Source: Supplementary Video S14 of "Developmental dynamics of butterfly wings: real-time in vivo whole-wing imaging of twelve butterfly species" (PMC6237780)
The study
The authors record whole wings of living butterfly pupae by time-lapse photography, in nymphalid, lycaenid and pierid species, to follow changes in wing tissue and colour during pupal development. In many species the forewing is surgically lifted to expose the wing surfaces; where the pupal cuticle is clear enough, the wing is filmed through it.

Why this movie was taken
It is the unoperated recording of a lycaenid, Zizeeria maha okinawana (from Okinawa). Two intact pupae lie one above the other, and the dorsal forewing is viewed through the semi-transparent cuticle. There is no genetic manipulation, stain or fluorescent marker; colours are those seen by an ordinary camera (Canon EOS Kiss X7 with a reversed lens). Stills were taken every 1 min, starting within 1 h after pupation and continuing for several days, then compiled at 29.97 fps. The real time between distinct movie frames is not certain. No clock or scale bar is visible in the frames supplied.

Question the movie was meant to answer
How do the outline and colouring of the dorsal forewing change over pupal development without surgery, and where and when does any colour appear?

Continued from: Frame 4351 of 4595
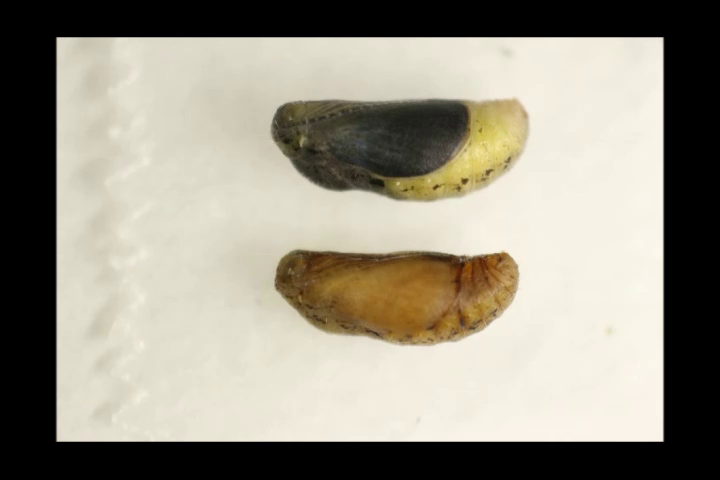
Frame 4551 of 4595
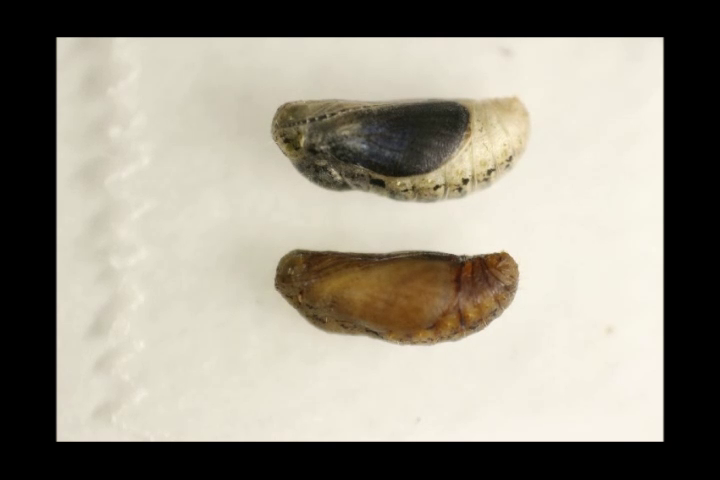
The upper pupa is becoming a pharate adult ready to emerge. Its abdomen first melanizes along the back, where dark patches form segment by segment from the waist rearward and level off by about frame 4450. Meanwhile the flanks lose their yellow and turn silvery white, and pale rings open between segments, first along the back. After about frame 4515 the thorax, then abruptly the wing base, take on a silvery sheen. The cuticular spots stay put, so the change lies beneath them. Air replacing moulting fluid under the pupal cuticle would scatter light this way; maturing pale abdominal scales could add to it.

Blue over the middle and base of the wing strengthens well before that sheen reaches the wing, concentrated in vein-bounded streaks while the outer margin stays black. This favours scale structural colour over weak cuticular scatter. It suggests a male, since females have black dorsal scales (PMC2931505), but the blue is limited and seen through cuticle.

The lower pupa turns duller brown over its whole body, darkest around its creased abdomen. Its lag means dark wing scales are not yet due, so their absence is uninformative; the body-wide browning, unlike anything in the upper animal, is the better sign of ill health.

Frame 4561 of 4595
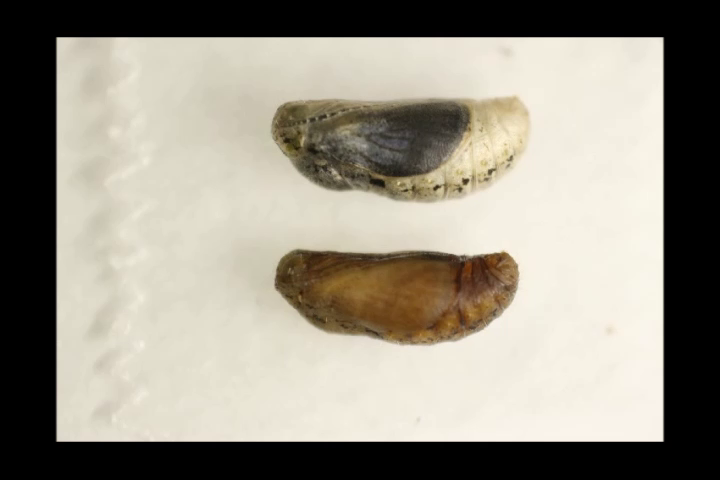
The upper pupa's moulting fluid is probably giving way to air over the whole forewing, as the silvery sheen that began at the wing base spreads outward. Within a few frames the near-black wing turns slate grey out to its margin, while its outline and the cuticular spots hold. Melanin would not vanish this fast, so the scales have probably kept their pigment and are now seen in or under a new layer of air. In a companion recording of this species, a hindwing exposed by lifting the forewing silvers in the same base-to-margin order before emergence. Air entering between the drying scales themselves therefore probably contributes, alongside pale reflection from the inner face of the cuticle. Slight retraction of the wing from its case could add to it.

The blue is now muted to violet-grey streaks between dark lines along the probable veins, so the air veils the blue here rather than brightening it. Its vein-bounded pattern still favours scale colour.

The lower pupa is unchanged over these few frames, which does not show whether it is alive. Neither cuticle has split.

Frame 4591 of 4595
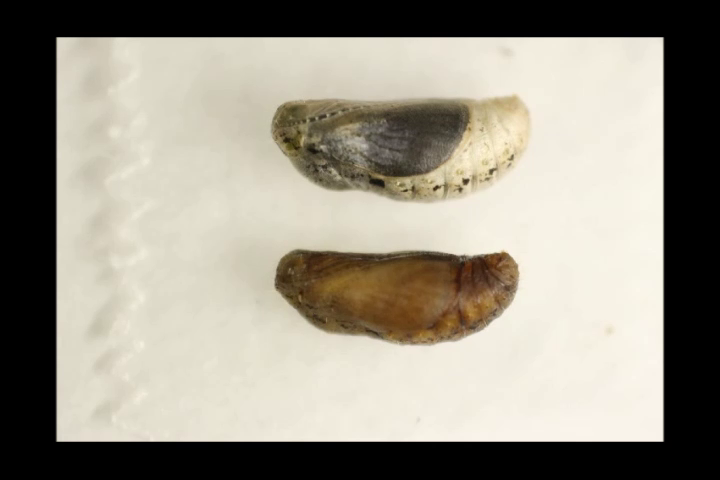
The upper pupa is settling into its last state before emergence, with the adult apparently complete inside. The silvery veil goes on brightening at the wing base through the first half of the interval and more weakly over the outer wing, then levels off. The thorax pales a little too, and the violet-grey streaks between the probable veins fade to neutral grey. The outline, banded antenna, pale abdomen and cuticular spots stay in place. That fits the last moulting fluid giving way to air around the scales and under the cuticle, with the fast phase ending here.

In a companion recording of an intact copper butterfly, a similar veil precedes emergence. In other butterflies, the adult then swallows air and pumps haemolymph forward to split the case along weak lines. No split, swelling or abdominal pumping is visible here, so eclosion itself is not shown.

The lower pupa stays brown and creased, with no dark wing scales. Given its lag of about 500 frames they would not be expected yet, so the movie alone does not show when its development stopped; the authors' supplementary legend says that it died soon after the imaging.

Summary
Each pupa builds adult wings beneath a cuticle that it first hardens and patterns. Times are frame numbers, because the real interval between frames is uncertain. Melanin spots appear after about frame 33 and level off by about 200 in the upper pupa and 300 in the lower, where brown marks along the wing border go on deepening. From about 1171 to 2881 the forewing changes from translucent to opaque creamy yellow. The outer wing yellows in a step (1400–1600 upper, 1950–2100 lower), leaving a pale rim. An exposed hindwing in a companion recording clouds in the same way, so the wing itself is the likely seat, probably through unpigmented scales.

The upper pupa pigments its eye from about 2830 and the lower from about 3200, reaching half darkness about 500 frames apart. The upper wing greys by 4051, then darkens from tip and outer margin (half-dark near 4249) to base (near 4300), followed by the back of the abdomen. Blue strengthens over the middle and base before 4551, as the abdomen turns silvery white. A silvery veil, probably air replacing moulting fluid, covers the wing by 4561 and brightens until about 4577. The lower pupa shows no dark scales and browns over its whole body. The authors' supplementary legend says that it died soon after the imaging. Neither emerges on screen.

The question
The movie answers this partly. Adult forewing colour is clear in one animal: it appears late, first toward the tip and outer margin (4241), becomes near black there (4281), and reaches the base by 4351. Blue, probably structural, is concentrated in vein-bounded streaks over the middle and base (from about 4329, strongest near 4540). Earlier spots belong to the pupal cuticle.

Outline is answered less well. The visible border holds throughout, but early on it is a cuticular mould. The pale rim inside it (from about 1500 in the upper pupa) stays distinct until it largely darkens with the wing (4241–4281), which favours marginal or fringe scales over discarded tissue. In this species the epithelia shrink and re-expand before coalescing (PMC8320941), but that adjustment is not resolved here. The lower wing supplies no adult pattern.

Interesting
First, the lower pupa pigments its eye but not its wing scales. Its lag of about 500 frames explains this without any arrest, because dark scales would be due only after the movie ends. Its body-wide late browning and its early brown lines at the wing–abdomen junction are not matched by the upper animal, and may reflect injury, infection or drying; its silhouette shrinks no more than the upper one's. Longer recording with heartbeat and ecdysteroid measurements in more pupae would show when such animals fail.

Second, scale darkening crosses from tip and margin to base in about 50 frames. Scales may mature in that order, or precursor supply or enzyme activation may be staggered. The order is clear in one animal. Staining staged wings for tyrosine hydroxylase and Ddc, and supplying dopamine to unpigmented wings, could separate these.

Third, the silvery veil spreads across the wing within a few frames and mutes the blue. An exposed hindwing of this species also silvers from base to margin before emergence, so air entering among the scales probably contributes, not only a gap beneath the forewing case. Optical coherence tomography or micro-CT could detect a gap, and wetting dissected wings would test both this and whether the blue is structural.

